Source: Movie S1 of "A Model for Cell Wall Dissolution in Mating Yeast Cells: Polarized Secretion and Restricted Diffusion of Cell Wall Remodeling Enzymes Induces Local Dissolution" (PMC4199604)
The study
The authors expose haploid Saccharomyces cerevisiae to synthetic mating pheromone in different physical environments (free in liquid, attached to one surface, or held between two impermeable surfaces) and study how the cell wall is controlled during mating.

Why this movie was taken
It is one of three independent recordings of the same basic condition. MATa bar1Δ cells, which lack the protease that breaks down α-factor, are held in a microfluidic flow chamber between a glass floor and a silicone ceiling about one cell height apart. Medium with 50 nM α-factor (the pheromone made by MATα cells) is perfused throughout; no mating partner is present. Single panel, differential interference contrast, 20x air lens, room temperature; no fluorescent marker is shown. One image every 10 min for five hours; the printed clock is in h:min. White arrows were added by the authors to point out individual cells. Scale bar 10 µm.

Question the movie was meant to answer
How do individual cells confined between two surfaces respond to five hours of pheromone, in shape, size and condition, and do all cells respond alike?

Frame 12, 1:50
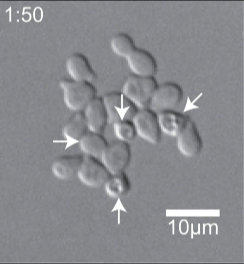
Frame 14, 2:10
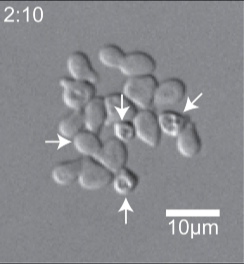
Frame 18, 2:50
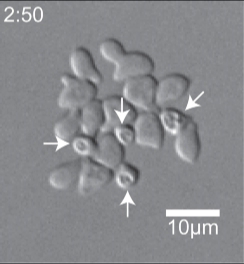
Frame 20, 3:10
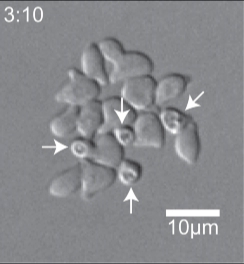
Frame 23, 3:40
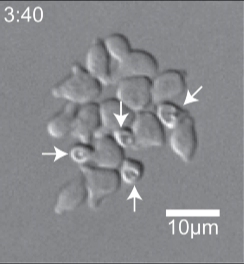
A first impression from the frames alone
The cells that had a transient abnormal episode are the ones that later grow broad fronts or several tips. In the frames, three surviving cells had a clear coarse or shrunken episode: two at 1:30 and the left-edge cell at 2:10. All three later show divided growth: the left-edge cell starts a second projection by 2:50, the lower middle cell has three by 5:00, and the pointed cell turns its single tip into a flat, two-cornered front by 2:50. In other work, wall or membrane damage in yeast activates Rho1 and Pkc1 and can disperse or redirect polarised actin and secretion. Inference: a repaired leak may reset the Cdc42 site, so multiple projections could partly record survived damage rather than only a missing gradient. The sample is three cells, and other survivors (for example the upper-left shmoo) also made second tips without a noticed episode.

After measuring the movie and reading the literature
Brief cell collapse does not predict extra tips
In three movies, all five yeast cells that briefly looked collapsed and then recovered later had several tips, but so did about 14 of 21 survivors without such an episode, and in four of the five the existing tip was still there afterwards.

The test that would decide this, a polarity or leak marker followed through each episode, does not exist in these movies, and the test that could be run did not establish the claim. The first reader saw three survivors of Movie S1 look briefly abnormal, later grow broad fronts or several tips, and proposed that repaired damage had reset their polarity.

The episodes are there. An untargeted search for one-frame contrast peaks picks out these three cells once arrow motion is set aside: two at 1:30, one at 2:10. Interior roughness rose 2.2-, 2.0- and 1.4-fold over flanking frames, while the eight other tracked S1 cells were flat at 1:30. The weakest is no larger than spikes in some other cells and rests on the image. One similar cell each in S2 and S3 was found by eye; measured ratios there do not stand out. The cells look shrunken and refractile, then normal; volume was not measured, and a small focus change in S1 at 1:30 is not fully excluded.

The claimed consequence does not stand out. By five hours, extra projections are common: about 6 of 11 S1 survivors without a noticed episode, and about 14 of 21 over three movies, against 5 of 5 with a clear episode (p=0.18). The direction favours the first reader, and adding three weak candidates afterwards gives p=0.048, but that class was widened after the outcome was known. Scoring was unblinded, so a modest effect remains possible.

Where growth went argues against a lasting reset. Four of the five cells had a visible tip beforehand, and it was still there afterwards, mostly growing on. The fifth had no clear earlier tip. The pointed cell kept one tip for about an hour before flattening, and extra tips followed after 20 minutes to three hours. A loss of polarity shorter than ten minutes would be invisible.

The source paper discusses neither. Its Fig 3C prints the 90 min frame with both episode cells unmarked; its text argues that small survivable holes can exist in sorbitol. Second projections without injury are known in bar1Δ cells above 50 nM pheromone (PMC2586657). Shrinking and re-swelling, with transient wall gaps as the suggested cause, is described in fig2Δ mating pairs, in a preprint that also reviews stress-induced polarity resets (PMC12363806).

So the association is not established and its parts are known. What is left is five unpartnered cells that seem to recover, four with the earlier tip still in place; the cause is untested. Four of five episodes fall at 1:30, near the onset of deaths, and a shared perfusion disturbance is unlikely but not excluded.

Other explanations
1. Damage resets the polarity site (first reader). For: 5/5 clear-episode cells become multi-tipped; stress is known to destabilise polarity (PMC12363806, PMC12975127). Against: existing tip still present in 4/5; about 14/21 without an episode; variable delay. A brief reset with return to the same place is not excluded. About 12%.

2. Shared cause: early, strongly polarised cells both have episodes and make more tips. For: 4 of 5 had a tip before the episode; the source links death to tighter polarisation. Against: not separately tested. About 25% for any residual association.

3. Episode is a focus or optical change. For: the S1 edge measure rose at f10; S2/S3 and pointed-cell ratios are not exceptional. Against: the other eight tracked S1 cells were flat at f10, and the image change is confined to single cells. About 10%.

4. Shared perfusion or osmotic disturbance at 1:30. For: 4 of 5 clear episodes are at 1:30 in three independent movies. Against: most cells unaffected, one at 2:10, and deaths begin near 80 min anyway. About 10%.

5. Crowding or blocked tips broaden fronts. For: the pointed cell sits among corpses. Against: rim cells with free space also make second tips. Partial contributor, about 30%. These are not mutually exclusive.

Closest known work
Nearest for the tips: PMC2586657 (opened). Many bar1Δ cells above 50 nM α-factor make second projections, with no injury involved. Same behaviour; differs in using a gradient and 6 h.

Nearest for the episode and the idea: PMC12363806 (opened). In fig2Δ mating pairs some cells "appeared to shrink and then re-swell", read as partial loss of cytoplasm perhaps via transient wall gaps; its introduction describes stress-induced loss of polarity as a corrective reset. Differs in having partners and mutants.

PMC4199604 (source; passages opened): same movie; lysis, and small survivable holes argued; no recovery or tip count.
PMC12975127 (opened): laser damage moves exocytosis machinery from bud tip to wound; vegetative cells, no shmoo outcome.
PMC5790295 (opened): wall piercing and lysis at projection tips; no recovery in passages read.
PMC4831791 (opened): search terms for multiple projections found nothing.

Left as new: only that apparent recovery occurs in 5 unpartnered bar1Δ cells, with the earlier tip still present in 4.

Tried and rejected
Automated transient search: usable in S1; in S2/S3 swamped by moving arrows and text. Tracked roughness: separates two of three S1 episodes clearly; does not separate the pointed cell or the S2/S3 cells from spikes elsewhere. p=0.048 with weak episodes: not used, class enlarged after the outcome was known. Not done: area segmentation (touching cells in DIC), blind scoring, S4 scoring (184x150 px). No tool calls remained for further tests.

